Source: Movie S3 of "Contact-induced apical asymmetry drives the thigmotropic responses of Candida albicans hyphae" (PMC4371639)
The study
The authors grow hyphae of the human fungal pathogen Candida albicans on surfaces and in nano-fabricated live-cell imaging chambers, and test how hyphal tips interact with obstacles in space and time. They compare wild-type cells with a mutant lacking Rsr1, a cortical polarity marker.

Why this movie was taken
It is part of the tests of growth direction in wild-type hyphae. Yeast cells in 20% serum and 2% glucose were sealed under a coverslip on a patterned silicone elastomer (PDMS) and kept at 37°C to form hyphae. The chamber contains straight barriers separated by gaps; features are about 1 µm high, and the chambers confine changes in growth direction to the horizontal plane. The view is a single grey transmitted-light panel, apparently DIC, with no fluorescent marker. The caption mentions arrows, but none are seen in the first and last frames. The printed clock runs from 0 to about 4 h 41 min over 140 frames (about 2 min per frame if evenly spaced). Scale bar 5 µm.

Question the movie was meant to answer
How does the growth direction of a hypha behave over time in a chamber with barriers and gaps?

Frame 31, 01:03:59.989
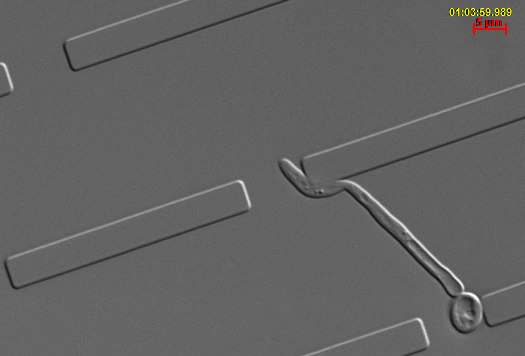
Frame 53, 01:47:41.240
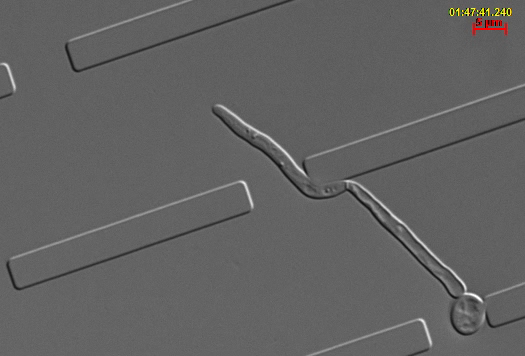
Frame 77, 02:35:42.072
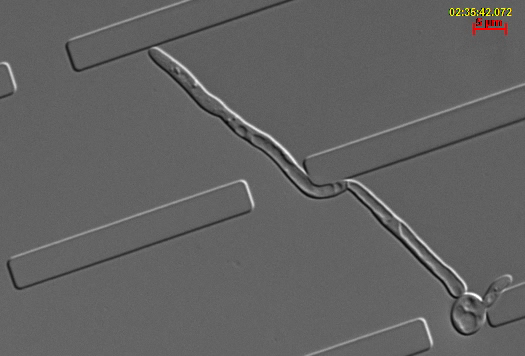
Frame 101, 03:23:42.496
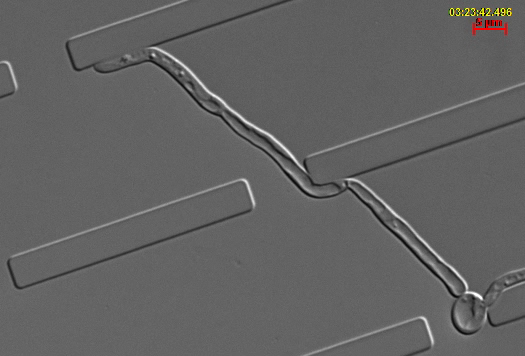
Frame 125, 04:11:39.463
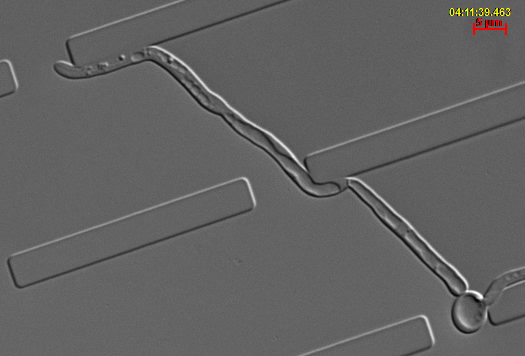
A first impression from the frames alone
Second heading recovery is weaker after a longer time on the wall, so the directional cue may fade with contact. In the frames, the tip swings back within a few degrees of its first axis soon after the first barrier, which it followed from about 24 to 54 min. After the second barrier, followed from about 2 h 36 min to 3 h 42 min, it stays about 20° short. The notes blame the loss of growth. An untested alternative is that the cue decays with time or length of deflected growth, since the second contact lasted roughly twice as long. Even so, most of the deflection was undone after more than an hour on the wall, so the cue is not erased quickly. Slowing and decay are confounded in this one cell.

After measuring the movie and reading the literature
Fungal thread's second turn back was incomplete
One Candida thread steered fully back to its old direction after one wall but about 9–14 degrees short after a second, longer wall; it was still turning and growing very slowly when filming ended, so this one case cannot show that its sense of direction fades.

The test that would decide this, many hyphae leaving walls of several lengths at normal speed, cannot be run: the film holds one hypha and two exits. No other movie shows a comparable exit (0 of 4).

A Candida albicans hypha in a flat chamber met two barriers, slid along each, and turned back at the barrier's end. The first reader saw full recovery after the first, about 20° short after the second, and suggested that the direction cue fades with contact.

The asymmetry is seen but smaller. The first axis was 44–45°. After barrier 1 the hypha ran at 45–51°; after barrier 2 its inner wall points 23–25° and its outer wall 34–38°. The shortfall is about 14° from the first axis and about 9° from the heading on which it approached barrier 2. The first contact was misread: it lasted about 19 min (frames 14 to 23–24), against 66 min for the second (frames 77–110). Path lengths were 4.6 and 11.0 µm.

Two facts weaken the fading idea. The second turn is unfinished: the outer wall rises from 19 to 48° relative to the barrier with no plateau, whereas after barrier 1 it levels at 64–67°. And the tip had nearly stalled: speed fell from about 0.28 µm/min to 0.19 and 0.15 on the wall, 0.08 past the corner, then below 0.05.

Two measurements go the other way. At matched outer-wall length the second turn lags by 14°, at about 12 rather than 16°/µm. And its heading, about 30°, lies at or just below this hypha's open-space wander of 31–48°, so wander alone is borderline. Geometry also differs: at corner 1 the hypha hugged the barrier's end face for about 2 µm, at corner 2 under 1 µm, and the first exit was out of focus. Time, length, speed, age and geometry change together.

The source paper shows this hypha in Fig 4A and plots approach against exit angles for 52 wild-type hyphae; about half changed by under 20°, the rest by more. It does not relate exit error to contact time in the parts read. In Neurospora, recovery within about 20° and memory over ten hyphal diameters are known; span differs between species and is short in Armillaria. What is left is an untested question in Candida.

Verdict: a modest shortfall in 1 of 2 exits, best read as an unfinished turn in a slowing tip within ordinary scatter (inferred, about 60%). Fading is neither shown nor excluded; no cause was tested.

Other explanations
Rivals can act together, so the probabilities overlap.
1. Directional cue fades with contact time or length. For: contact 3.5x longer in time and 2.4x in length; 14° lag at matched length. Against: n = 1 exit of each kind; heading not at plateau; contact time, length, speed, cell age and geometry covary; 44–48° of the 58–63° deflection was undone after 66 min. About 0.1.
2. A slowing tip turns less per µm (speed-dependent steering or lateral force). For: speed fell before the exit, on the wall; about 12 vs 16°/µm. Against: no independent variation of speed; the last 1.5 µm turned at about 13°/µm, nearer the first corner. About 0.3.
3. Local geometry. For: at corner 1 the hypha hugs the barrier's end face for about 2 µm and its outer wall turns throughout the short contact; at corner 2 it lies parallel to the wall for several µm and hugs about 0.8 µm of end face, so corner 1 may include contour-following. Against: n = 1 each, first corner filmed out of focus. About 0.3 as a contributor.
4. Measurement artefact (defocus, dome shape, DIC shading). For: inner and outer walls differ by about 10° at the short second tip. Against: both walls and the arc-length trace show a shortfall. About 0.15 as a main cause.

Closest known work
Nearest: PMC4371639 (source, opened): same hypha and same measure (approach vs exit angle); does not relate exit error to contact time or length in the parts read.
PMC6613077 (opened by keyword): Neurospora crassa hyphae recover direction within about one hyphal diameter of the wall's end and 'to within an ∼20° error'; memory 'persists even over distances greater than 10 times the hyphal diameter'. Same phenomenon and error size; other species; speaks against quick fading there.
PMC12109565 (opened by keyword): memory span differs between species, very long 'lengthwise (and consequently timewise)' in N. crassa, 'short span' and lost after a few micrometres in Armillaria mellea. Fading with path is an existing idea; no Candida test appeared in the passages read.
PMC8480888 and PMC1885950: seen in search results only, not opened.
Left as new: only an untested question, whether exit error grows with contact length in Candida.

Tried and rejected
- Standard-deviation kymograph along the path: unreliable at frames 109–111 (tip beside the barrier edge; the -0.31 µm/min fit for frames 104–112 is an artefact) and saturated near the path end after frame 135, so late speed came from tip radii.
- Blob tracking of the second exit failed, catching the barrier edge; discarded.
- Automatic 'turn per µm after heading = 0' was useless for barrier 2, where the hypha lies at 0–8° for several µm; heading aligned at about 20° instead.
- Outer-wall trace of corner 1 at frames 136–140 jumped to a wrong edge at its start; that part not used.
- First estimate of corner 1 was about 0.7 µm off; corrected.
- Ray-trace tip radii at barrier 1 for frames 24–28 and 30 were false maxima on the barrier edge; not used.

